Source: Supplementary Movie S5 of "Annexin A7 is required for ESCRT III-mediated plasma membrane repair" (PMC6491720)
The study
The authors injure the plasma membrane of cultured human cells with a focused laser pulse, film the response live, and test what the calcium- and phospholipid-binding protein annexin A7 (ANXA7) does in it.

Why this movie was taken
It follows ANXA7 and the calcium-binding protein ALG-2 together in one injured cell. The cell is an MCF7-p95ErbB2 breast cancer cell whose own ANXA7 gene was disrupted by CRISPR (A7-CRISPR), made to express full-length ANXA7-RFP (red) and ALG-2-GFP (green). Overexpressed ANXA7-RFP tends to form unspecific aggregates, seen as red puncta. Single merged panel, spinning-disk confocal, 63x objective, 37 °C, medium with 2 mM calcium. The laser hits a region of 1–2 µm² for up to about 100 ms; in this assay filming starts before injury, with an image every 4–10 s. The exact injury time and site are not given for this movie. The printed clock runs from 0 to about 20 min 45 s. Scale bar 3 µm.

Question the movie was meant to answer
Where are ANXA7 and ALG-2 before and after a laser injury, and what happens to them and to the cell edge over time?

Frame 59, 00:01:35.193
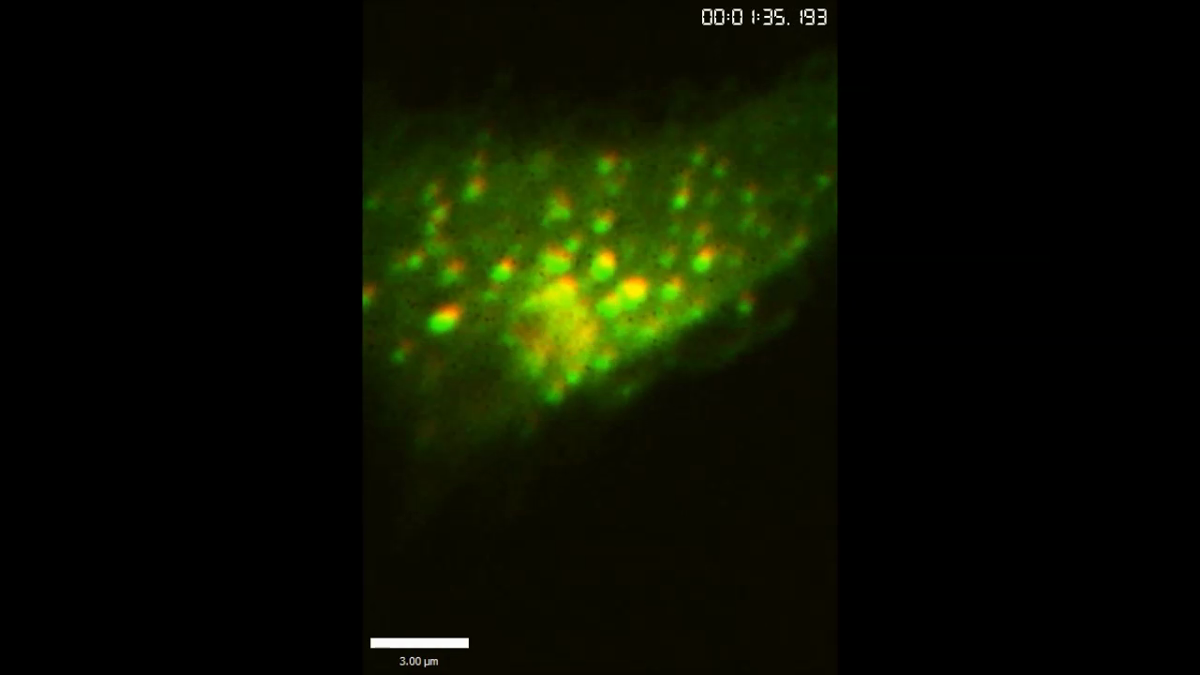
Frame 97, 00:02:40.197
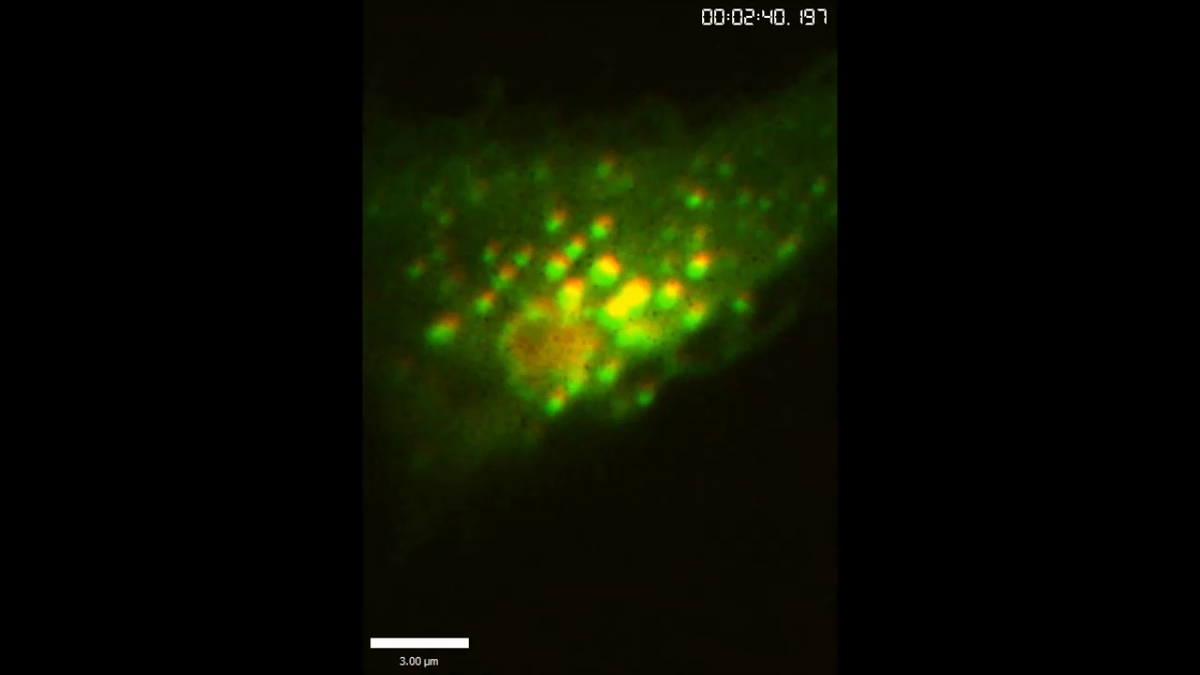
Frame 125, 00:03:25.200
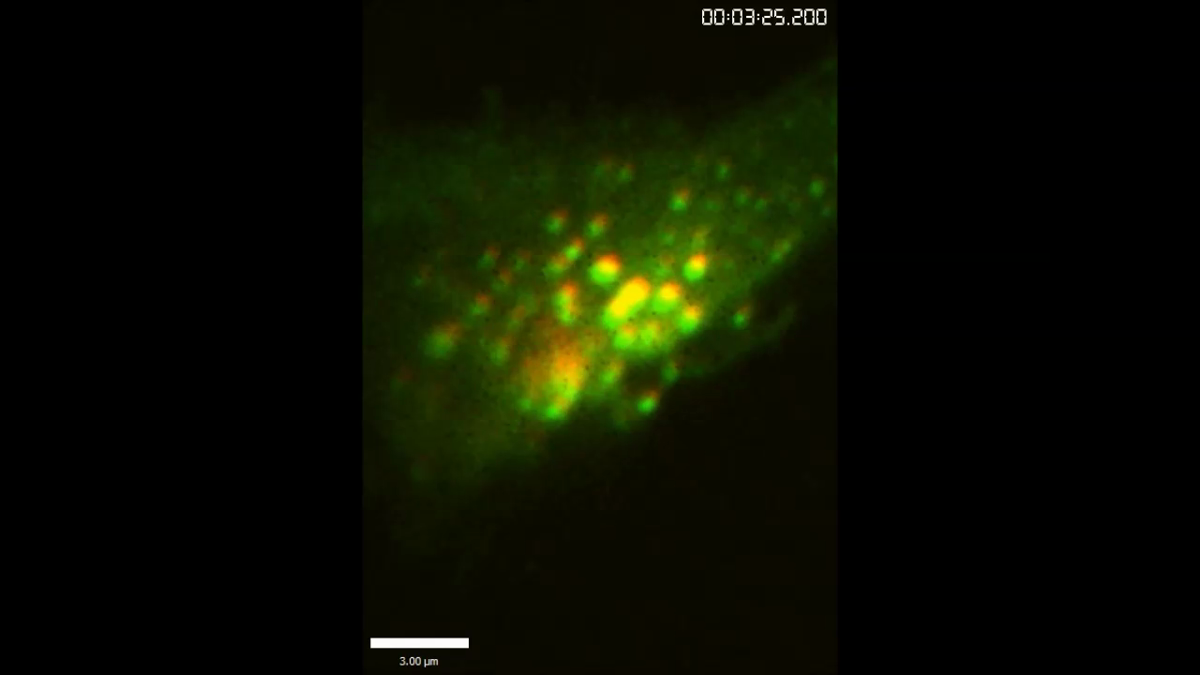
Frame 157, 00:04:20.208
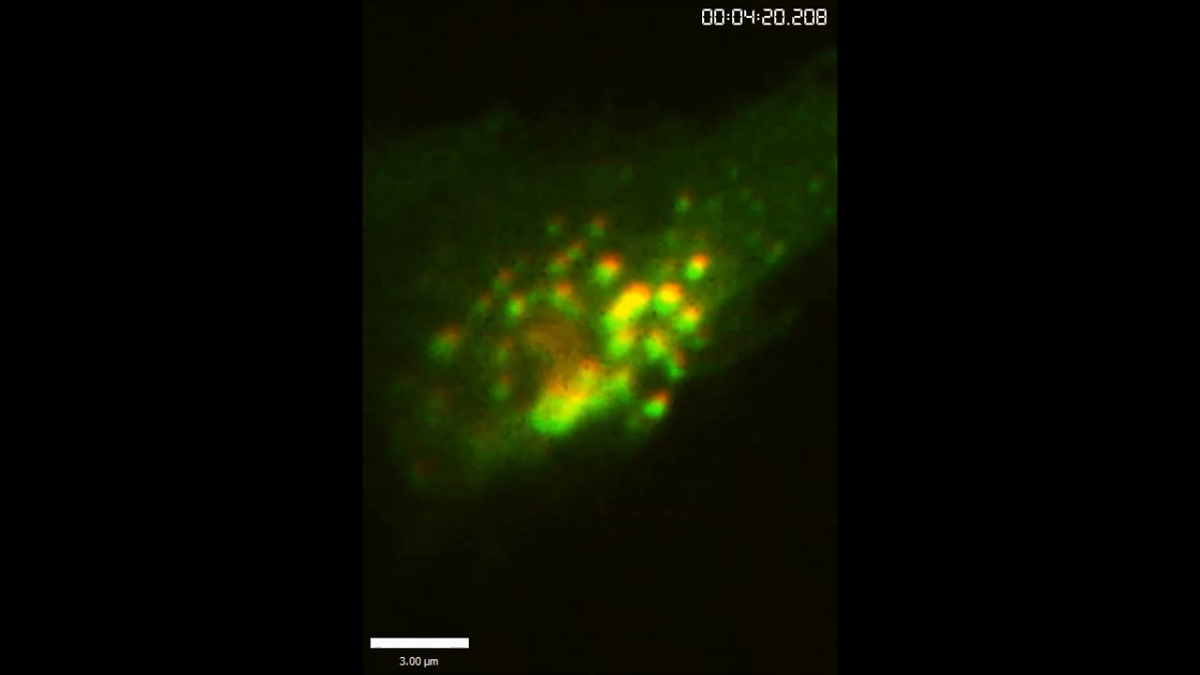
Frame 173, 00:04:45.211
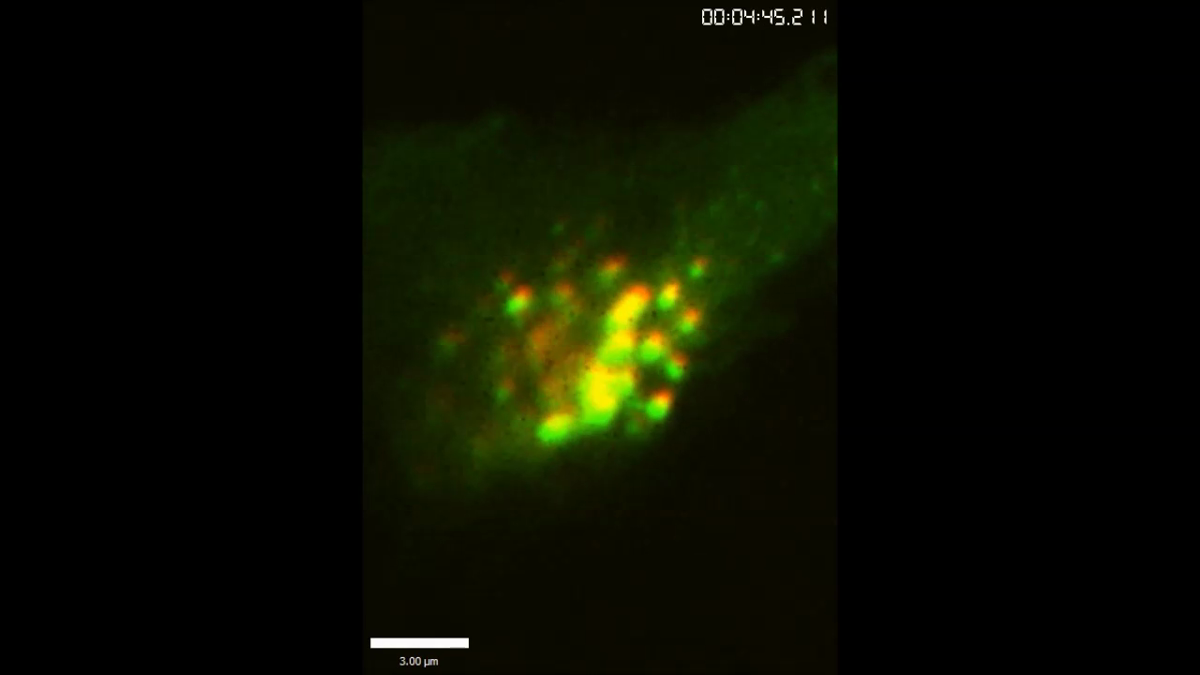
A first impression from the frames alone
The zone holding ALG-2–ANXA7 puncta shrinks inward toward the wound. Seen: puncta fill the visible cell at 1:35. They then fade first in the far arm and near the opposite edge while those near the wound brighten. By about 5:15 almost all lie within a patch roughly 5 µm across. Inference: a calcium field contracting toward a closing wound would release ALG-2 from the outside in. Large bodies growing at the expense of small ones, or transport and cortical contraction toward the wound, would look similar. The shrinking boundary could act as an internal readout of the calcium gradient. Bleaching alone would not be ordered by distance, but thinning of the far cytoplasm contributes.

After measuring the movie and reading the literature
Repair-protein spots vanish from far to near wound
In three filmed cells, spots of a calcium-sensing repair protein appeared across much of the cell within seconds of wounding and then disappeared, the farthest tending to go first; in the two cells where single spots were followed they faded almost in place.

What is missing comes first: calcium was never imaged here, so the loss can be measured but its cause cannot be tested.

In this cell ALG-2 puncta fill the field at 10-20 s, earlier than the first reader placed them. They then disappear in an order related to distance. Puncta 7-10 µm from the wound centre lost half their peak at a median of 75 s, those within 3.6 µm at about 250 s (51 tracks, rho -0.68; -0.52 allowing for brightness). The trend has scatter, and a cruder measure gave only -0.37, but ring averages agree in both colours and for three centres. At 315 s one of 19 puncta lay beyond 6 µm, against 17 of 52 at 30 s; a few spots are detected far out again after 420 s.

The zone shrinks mainly because puncta fade, not because they travel: 0 of 51 tracks ended more than 1 µm closer to the wound. Fusion is likely near the wound. The distant diffuse signal recovers, which argues against bleaching.

The order is seen in 3 of 4 wounded cells. In S4, 115 tracks give rho -0.75, though losses are nearly simultaneous from 9 to 18 µm. In S1 ALG-2 puncta spread outward within seconds, then clear from the far side and linger around the wound. S3 could not be tested.

A falling calcium signal is the best explanation (about 0.65). In S1 diffuse ALG-2 drops as puncta form and briefly returns as they go, and in S4 an adjacent process loses its puncta while its diffuse signal rises, although it may be part of the same cell. Calcium-induced ALG-2 puncta are known. Against it, in S5 itself the diffuse pool falls as puncta fade, so the wound cluster may be drawing material away (about 0.25). Clearing rates also differ about sixfold between S5 and S4. The reader's idea is therefore partly supported: ordered loss is seen, the calcium cause is inferred.

The paper prints this cell at 105 and 540 s, on either side of the change, and says ANXA7 confines ALG-2 to the wound. The parts I read do not describe the order of loss. Since ALG-2 puncta induced by calcium are established, this is a new spatial case of a known behaviour; one recalled close paper could not be opened.

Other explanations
1. Wound cluster as a sink, starving distant puncta or growing at their expense (about 0.25 as main cause; probable contributor in S5). For: in S5 diffuse signal falls below its start (4-6 µm: green 49 to 18, red 19 to 6) as the wound brightens. Against: in S4 far diffuse green ends at or above its start; in S1 it partly returns as puncta go; the S4 adjacent process has no cluster of its own (weak if it is the same cell). Sink and calcium fall are not exclusive and cannot be separated here.
2. Transport or contraction towards the wound (about 0.05 for the main trend). Against: 0 of 51 and 0 of 115 tracks ended more than 1 µm closer. For: fusion near the wound.
3. Focus, thinning or bleaching (about 0.05). For: S5 changes shape; S1 bleaches. Against: S5 diffuse signal recovers; red aggregates stay visible in S4, by eye.
4. Detection bias from brighter puncta near the wound. For: brightness predicts survival (rho 0.53). Against: own-peak threshold keeps the order, partial rho -0.52 and -0.74.

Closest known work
PMC10907313 (nearest outside paper; opened, passages): thapsigargin raises calcium and ALG-2 rapidly forms puncta colocalised with Sec31A. Same: calcium-induced ALG-2 puncta. Differs: no wound and no spatial order of loss in the passages read.
PMC6491720 (source; opened): same cells; reports recruitment, confinement to the wound and shedding. Differs: no distance-ordered loss in what I read.
PMC5037681 (review; opened, passages): ALG-2 partners include Sec31A, ANXA7, ANXA11; its references list a 2007 paper titled "ALG-2 oscillates in subcellular localization, unitemporally with calcium oscillations" (title seen only).
PMC4333728 (id recalled for Scheffer 2014, ALG-2 in wound repair): not available, so it may already show this.
PMC8877144 (search opening only): annexins A4 and A6 reach a wound as a wave along the muscle membrane.
Left as new, subject to the unread papers: the far-to-near order of puncta loss after a wound.

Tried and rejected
Time of last detection gave a weaker order (rho -0.37), partly because tracks near the wound break on merging; I then used time to half of own peak, a change made after seeing the first result. Ring averages, which do not depend on tracks, agree. Other wound centres did not change the order. The idea that far puncta hold ALG-2 alone fails in S4 and S5, where red also rises (S5 outer puncta 1.7 to 9.4), though S1 shows no clear ANXA7-GFP rise beyond about 10 µm. S3 was viewed and set aside. One S4 measurement ran out of memory and was redone.

